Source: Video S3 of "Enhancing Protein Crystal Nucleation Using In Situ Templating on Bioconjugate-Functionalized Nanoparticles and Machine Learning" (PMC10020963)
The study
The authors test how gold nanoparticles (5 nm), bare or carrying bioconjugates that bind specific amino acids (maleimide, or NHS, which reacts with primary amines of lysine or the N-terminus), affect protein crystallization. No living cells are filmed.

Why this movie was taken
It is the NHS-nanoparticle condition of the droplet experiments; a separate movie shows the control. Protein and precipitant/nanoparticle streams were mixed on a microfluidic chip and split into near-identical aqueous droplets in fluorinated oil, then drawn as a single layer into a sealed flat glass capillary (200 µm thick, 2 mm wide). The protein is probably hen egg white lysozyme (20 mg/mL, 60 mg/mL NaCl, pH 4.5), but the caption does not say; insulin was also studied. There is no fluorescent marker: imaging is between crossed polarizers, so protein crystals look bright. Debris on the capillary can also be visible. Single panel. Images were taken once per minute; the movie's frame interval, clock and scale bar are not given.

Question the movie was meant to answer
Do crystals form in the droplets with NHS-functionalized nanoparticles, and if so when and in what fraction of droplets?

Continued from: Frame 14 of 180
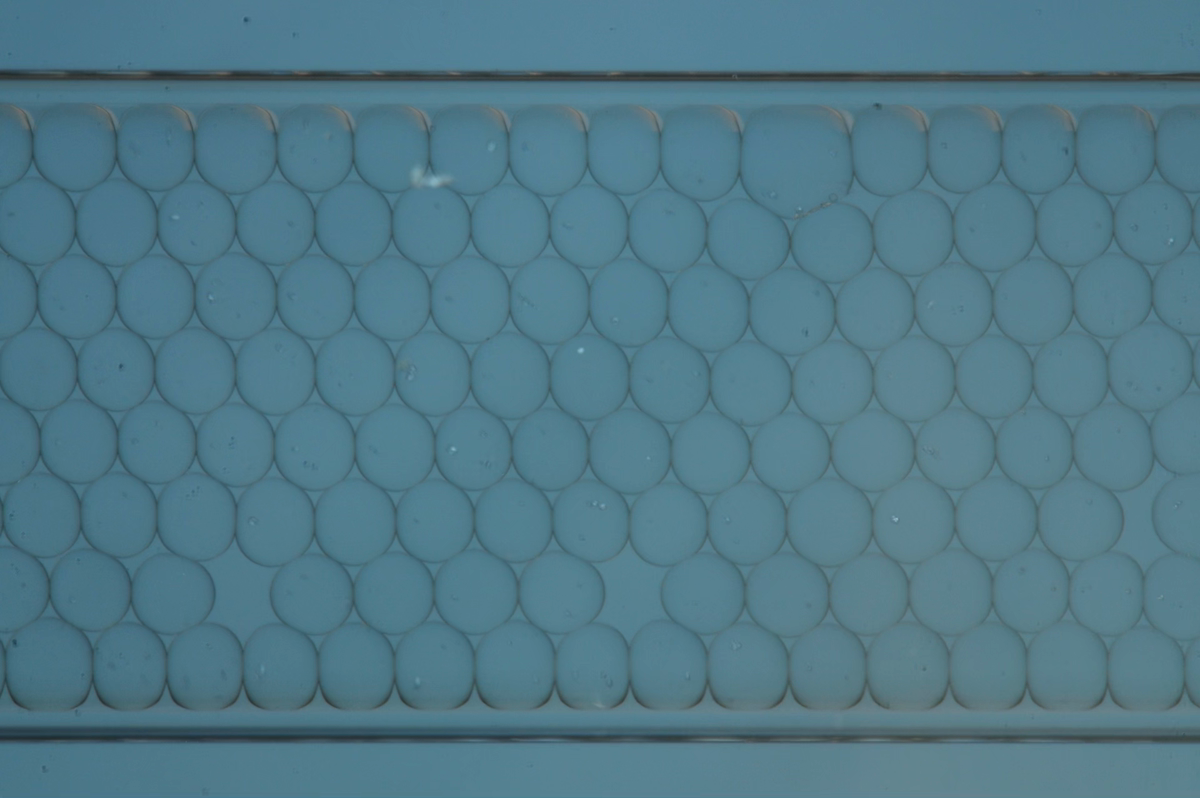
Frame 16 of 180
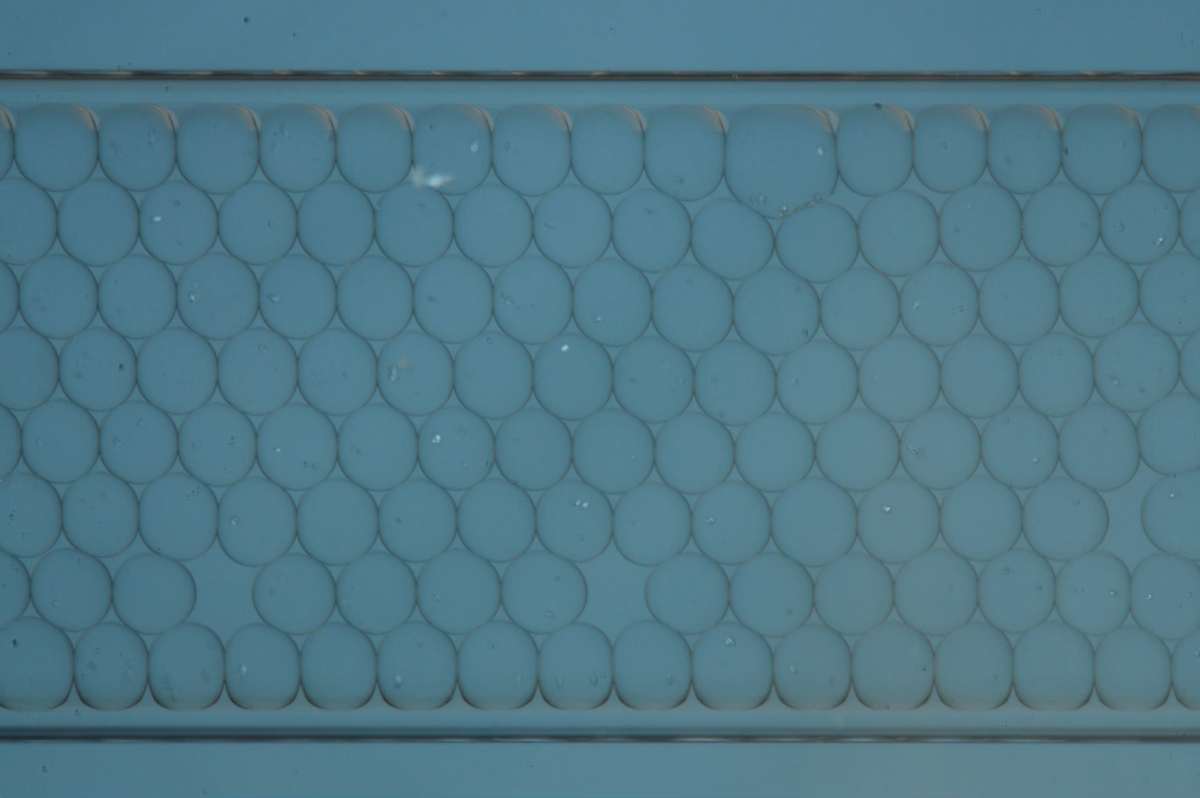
Supersaturated protein is building solid in more droplets. The second-row body is brighter and slightly larger over successive frames while holding its place in its moving droplet. That persistence favours an early crystal over a tumbling particle, and the fourth-row body has gained too. Other specks strengthen in the third, fifth and wall rows, so the likely crystals sit in separate, sealed trials, as expected if each nucleated independently. None shows clear facets yet.

The bright point in the oversized droplet, dim at frame 14, is bright again in frame 15 and moves along with the droplet in frame 16. A crystal already there and turning between the polarizers would flicker this way.

Many droplets also carry faint bodies that travel along but stay dim; with these, about half the trials are occupied. They may be crystals whose optic axis faces the viewer, or non-crystalline aggregates, so brightness alone could undercount crystals. The raft slides about a ninth of a droplet width per frame, without fusion.

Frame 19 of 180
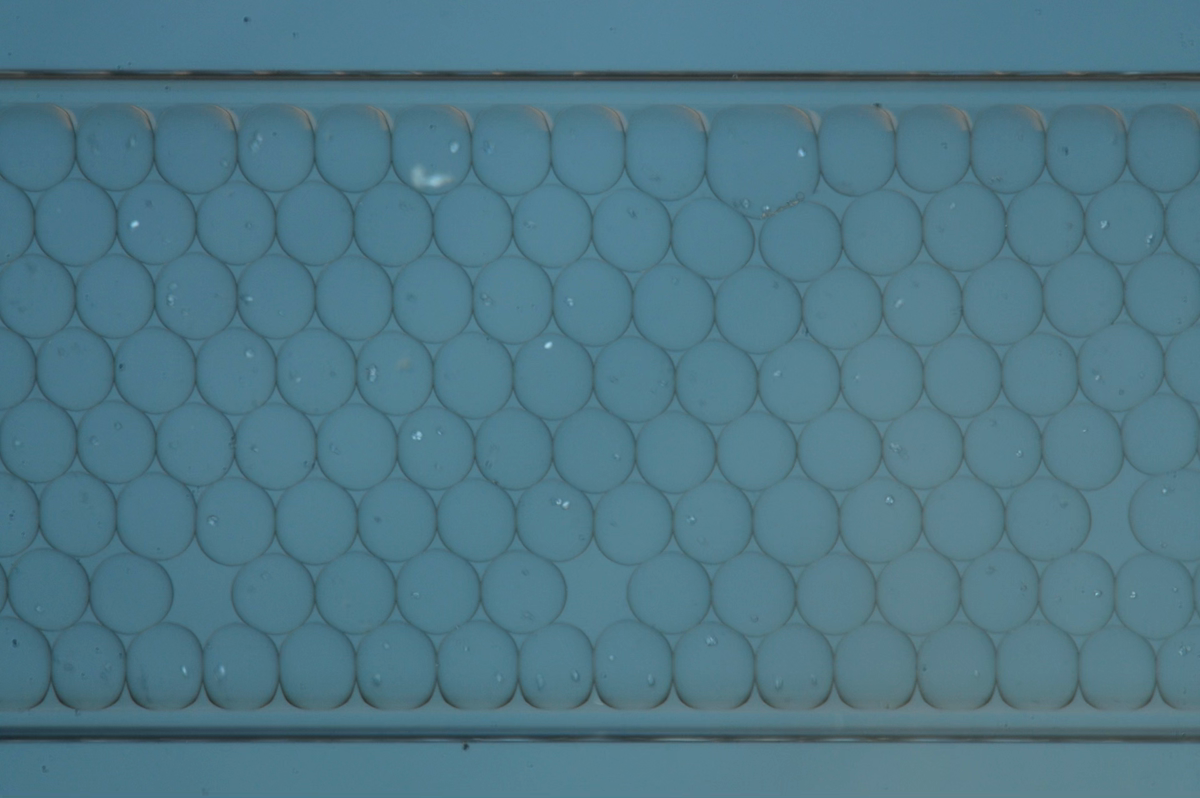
Supersaturated protein is now visibly adding to solid bodies that formed earlier. The second-row candidate enlarges and brightens steadily through frame 19 while keeping its place in its moving droplet, and the fourth-row body gains too. Sustained growth makes protein crystals the best reading for these two, although facets are still unresolved. Several dim bodies also become larger or better defined, including an elongated one in the fourth row that has been growing since the first frames, so growth is under way in many separate trials. The bright point in the oversized droplet persists and travels with it, which argues against a passing flash.

One fifth-row speck that was bright in frames 16 and 17 fades by frame 18 but remains as a dim body. A crystal turning toward extinction between the polarizers would probably do this more readily than one dissolving, so a bright-spot count could miss crystals.

Many droplets still look clear, so nucleation appears uneven between trials. The raft slides about a twelfth of a droplet width per frame, without fusion.

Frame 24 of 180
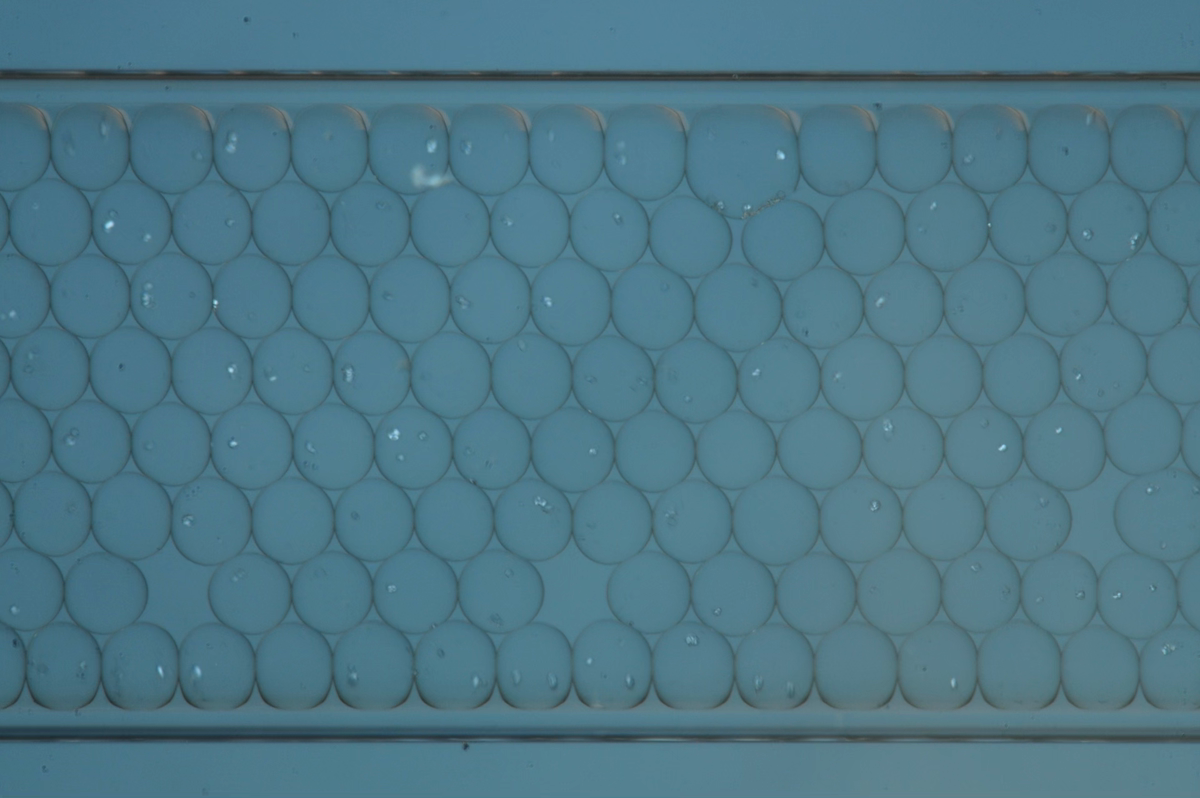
The protein keeps moving out of solution into solid bodies, and more droplets join in. In the second-row droplet, the first body stays bright while a second one nearby sharpens, so one sealed trial can hold several crystals, each probably grown from its own nucleus. Bodies also become clearer in wall-row droplets that had looked empty or nearly so, including one just before the oversized droplet, and paired bodies enlarge at the opposite wall. Later appearance could mean later nucleation or slower growth to visible size.

The fourth-row body stays bright until frame 22, then dims to a faint remnant by frame 24, while fifth-row bodies flare. Because growth continues elsewhere, birefringent crystals rotating toward or away from extinction explain this better than dissolution. That supports crystals but weakens my use of that body's brightening as evidence of growth.

Some trials still look clear. The raft slides about a seventeenth of a droplet width per frame, and no droplets fuse.

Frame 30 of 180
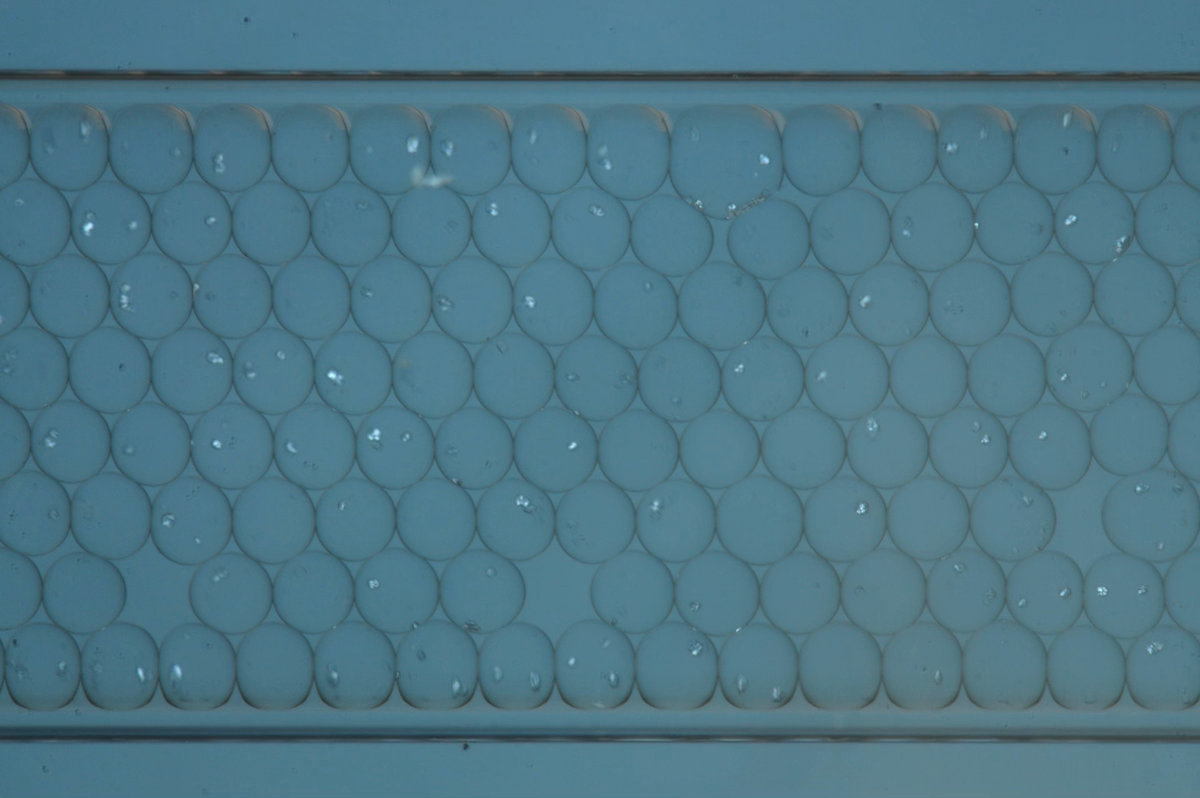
Crystals are growing quickly and new ones are still appearing. In the second-row droplet both bodies persist and the first is clearly larger and brighter, and bodies along both walls also become larger and better defined; across the layer the bright crystal area nearly doubles. Bodies also become visible in several droplets that had looked clear at frame 24, so nucleation, or growth of nuclei to visible size, has not stopped. A bright body beside the fixed debris moves with its wall-row droplet and stands apart from the debris, so it belongs to the contents. As crystals take up protein, they probably lower supersaturation in their own sealed droplets, but there is no sign yet that this is limiting them.

The crystals also turn and shift inside their droplets. A fourth-row body brightens sharply over frames 28 to 30 as its shape changes, another moves within its droplet by frame 30, and a speck at a third-row border dims after frame 28. Reorientation between the polarizers fits these jumps better than sudden growth or dissolution.

Roughly three quarters of the droplets now seem to hold bodies, though some are faint and none is clearly faceted. Several still look clear. The raft creeps about a twenty-fifth of a droplet width per frame, without fusion.

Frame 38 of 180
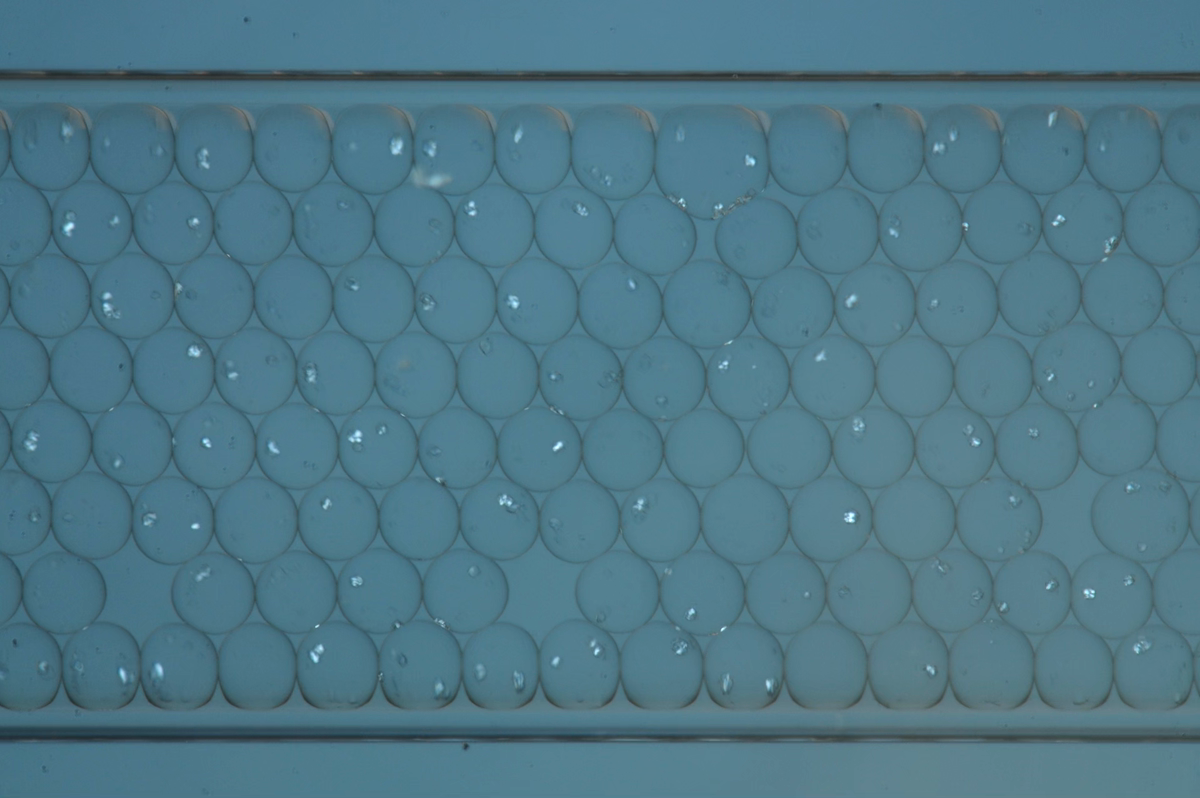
Crystals are in their fastest growth, and droplets are still joining. The mean bright crystal area in a droplet rises by about 60 percent in these eight frames, so protein is probably moving out of solution rapidly. Bodies in the second, third and fifth rows become larger or better defined. Some resolve into several adjoining lobes, which suggests intergrown crystals or a polycrystalline cluster and may be why clean facets are hard to see. Occupied droplets go from roughly three quarters to over four fifths, and the first bright points appear where droplets touch.

Reorientation still drives the sharpest changes. The fourth-row body that flared by frame 30 dims by frame 31 to a persistent two-part body. In the sixth row, a small companion beside an existing body, already bright at frame 30, goes dark at frame 31 and shines again by frame 33; it was there throughout, so this is a crystal turning and not a new nucleus. A dim fifth-row body shifts within its droplet as it brightens.

Several droplets remain clear, with no visible crystals, so nucleation is still rare enough to differ between near-identical trials. The raft creeps about a fortieth of a droplet width per frame, without fusion.

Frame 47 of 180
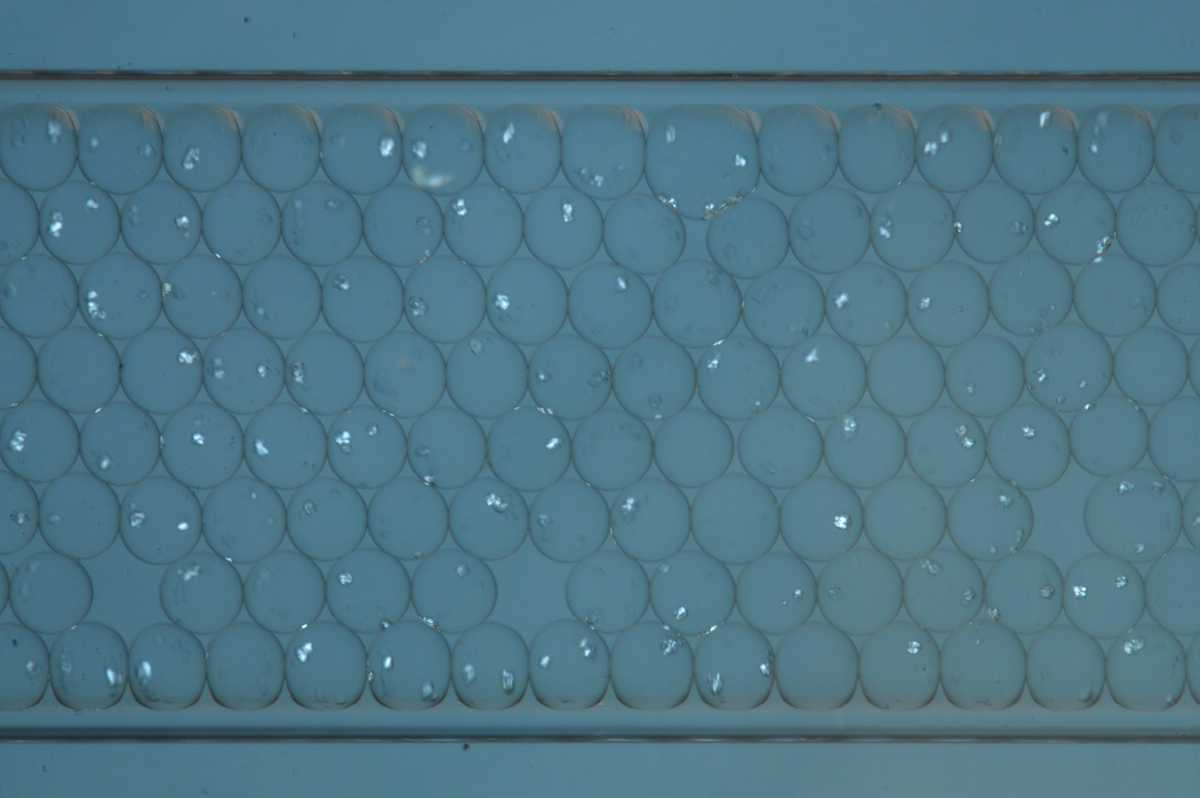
Crystals go on growing, and more of the clear droplets gain their first ones. The mean bright crystal area rises by about another 40 percent since frame 38 and bright points become clearly more numerous. A fourth-row droplet toward the trailing side that looked clear at frame 24 now holds a distinct bright body. About nine tenths of the droplets are occupied, counting dim bodies. This does not yet look like depletion: if each growing crystal draws down its own sealed droplet, the effect on growth is still small. A few trials in the middle rows and along the far wall still show no crystal.

Birefringence again changes faster than growth. In the sixth row, a bright body dims after frame 44 but remains as an outlined body of similar size by frame 47, so a crystal turning toward extinction fits better than dissolution. Conversely, a dim companion in a fourth-row droplet brightens by frame 41 and stays bright. It was already present, so this is not a new nucleus. Two far-wall bodies also shift within their droplets, showing that some crystals are still free to move.

The raft now creeps only about a sixtieth to a ninetieth of a droplet width per frame, without fusion.

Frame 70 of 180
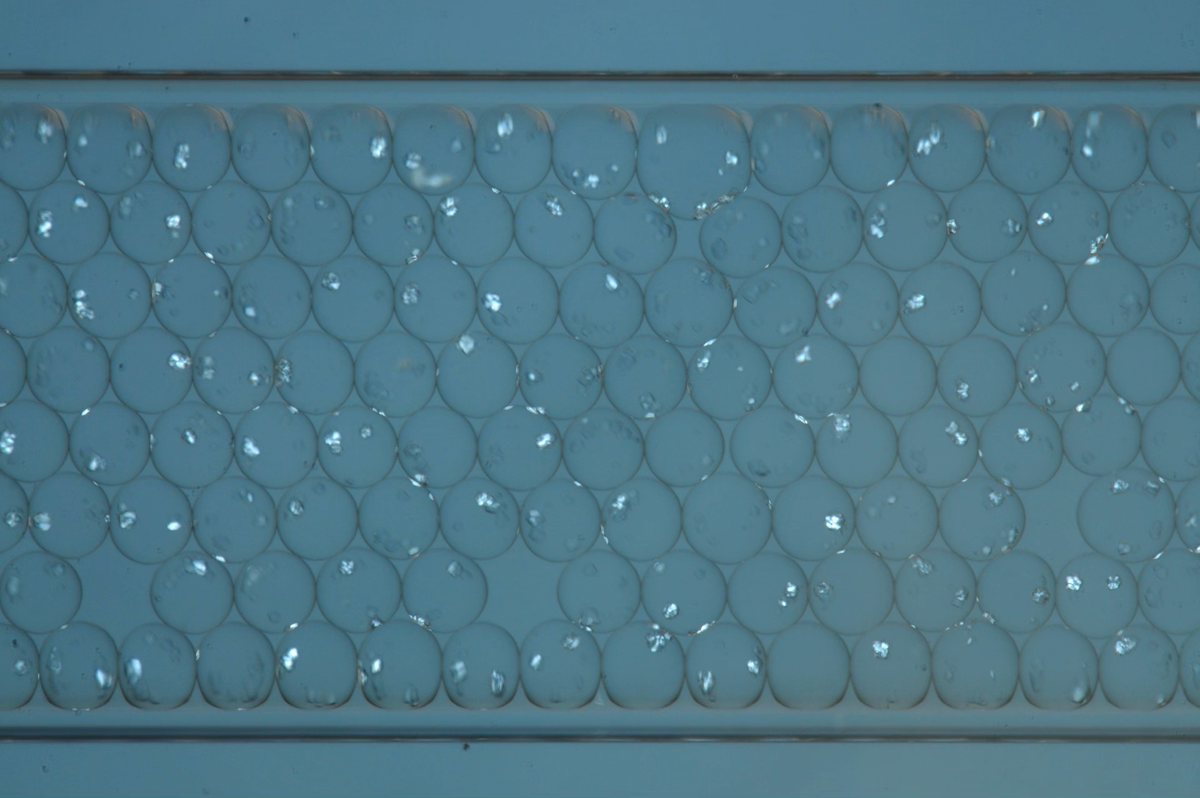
Protein is still crystallizing, now in the last few percent of clear droplets as well as on older crystals. In the sixth row near the trailing vacancy, a barely visible body becomes distinct and is brighter by frame 70. A nearly clear fourth-row droplet and one along the far wall now contain dim outlined bodies. These could be late nuclei or slow-growing older ones. A sealed trial without a crystal keeps its supersaturation, so it can still nucleate long after its neighbours have begun to deplete theirs.

Established crystals enlarge more slowly than before, as expected if their droplets are starting to run out of excess protein. One fourth-row body becomes larger, brighter and more angular, hinting at facets, while others remain clustered and lobed. A sixth-row speck, bright up to about frame 63, dims but remains, again fitting reorientation.

Bright lens-shaped points multiply where droplets touch, and their area about triples. The same contacts were dark in the early frames, so refraction at an edge cannot be the whole cause; crystals growing at or lodged against the oil interface are more likely. A few droplets still look clear. The raft moves only about an eighth of a droplet width in total and comes to rest by about frame 60, without fusion.

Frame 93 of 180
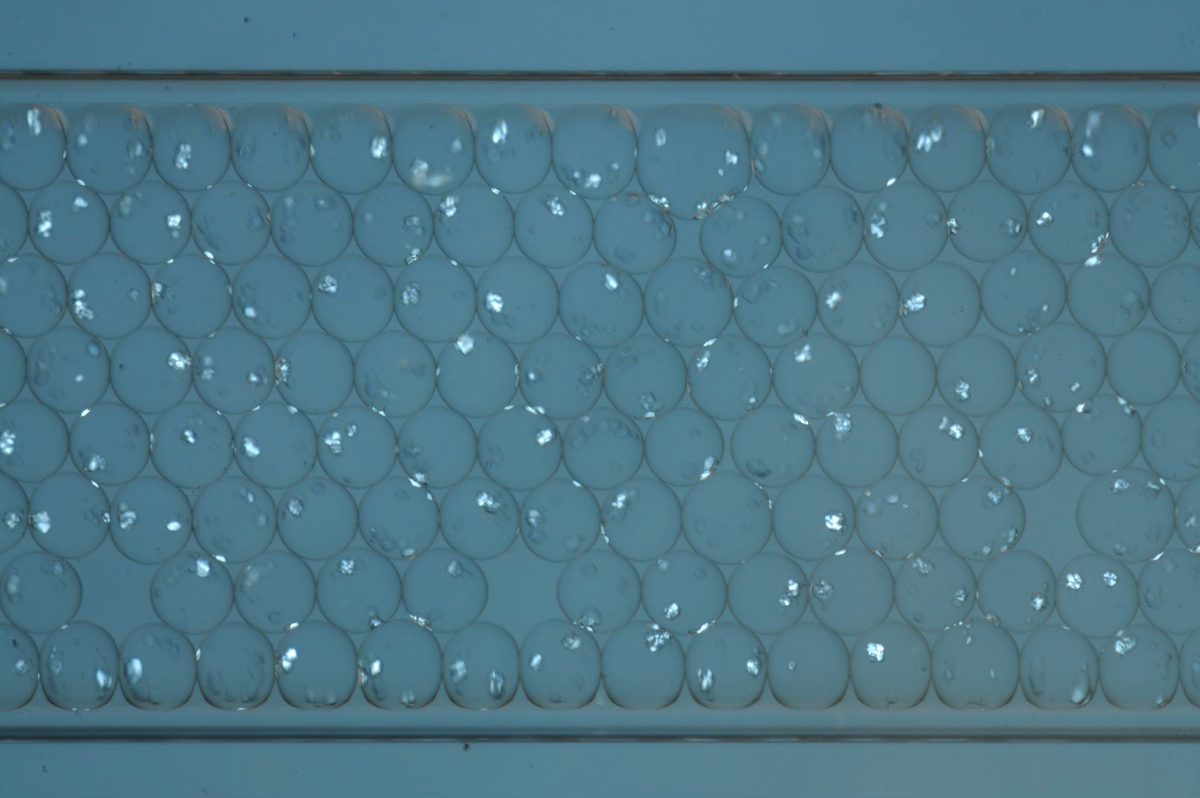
Supersaturated protein is still finding late routes into crystals, even though most droplets already hold them. A central fifth-row droplet that held only a faint body at frame 70 now contains a bright one at its rim. A far-wall droplet that was clear at frame 70 has gained a small body, first visible around frames 78 to 86 and bright by frame 93. Dim outlined bodies become clearer in a nearly empty sixth-row trial. These sealed volumes had little or no visible crystal drawing down their protein, so late nuclei are plausible, though older crystals could have grown, turned or drifted into view. Such delays fit nucleation by chance in each droplet.

Established clusters enlarge only slowly now, as expected if they have used up most of the excess protein around them. A body in a wall-row droplet brightens abruptly between frames 85 and 89 and stays bright. It was already present, so reorientation explains this better than growth.

The raft is at rest, without fusion. At least two fourth-row droplets remain clear, one of them near the trailing edge, so conversion is widespread but not complete.

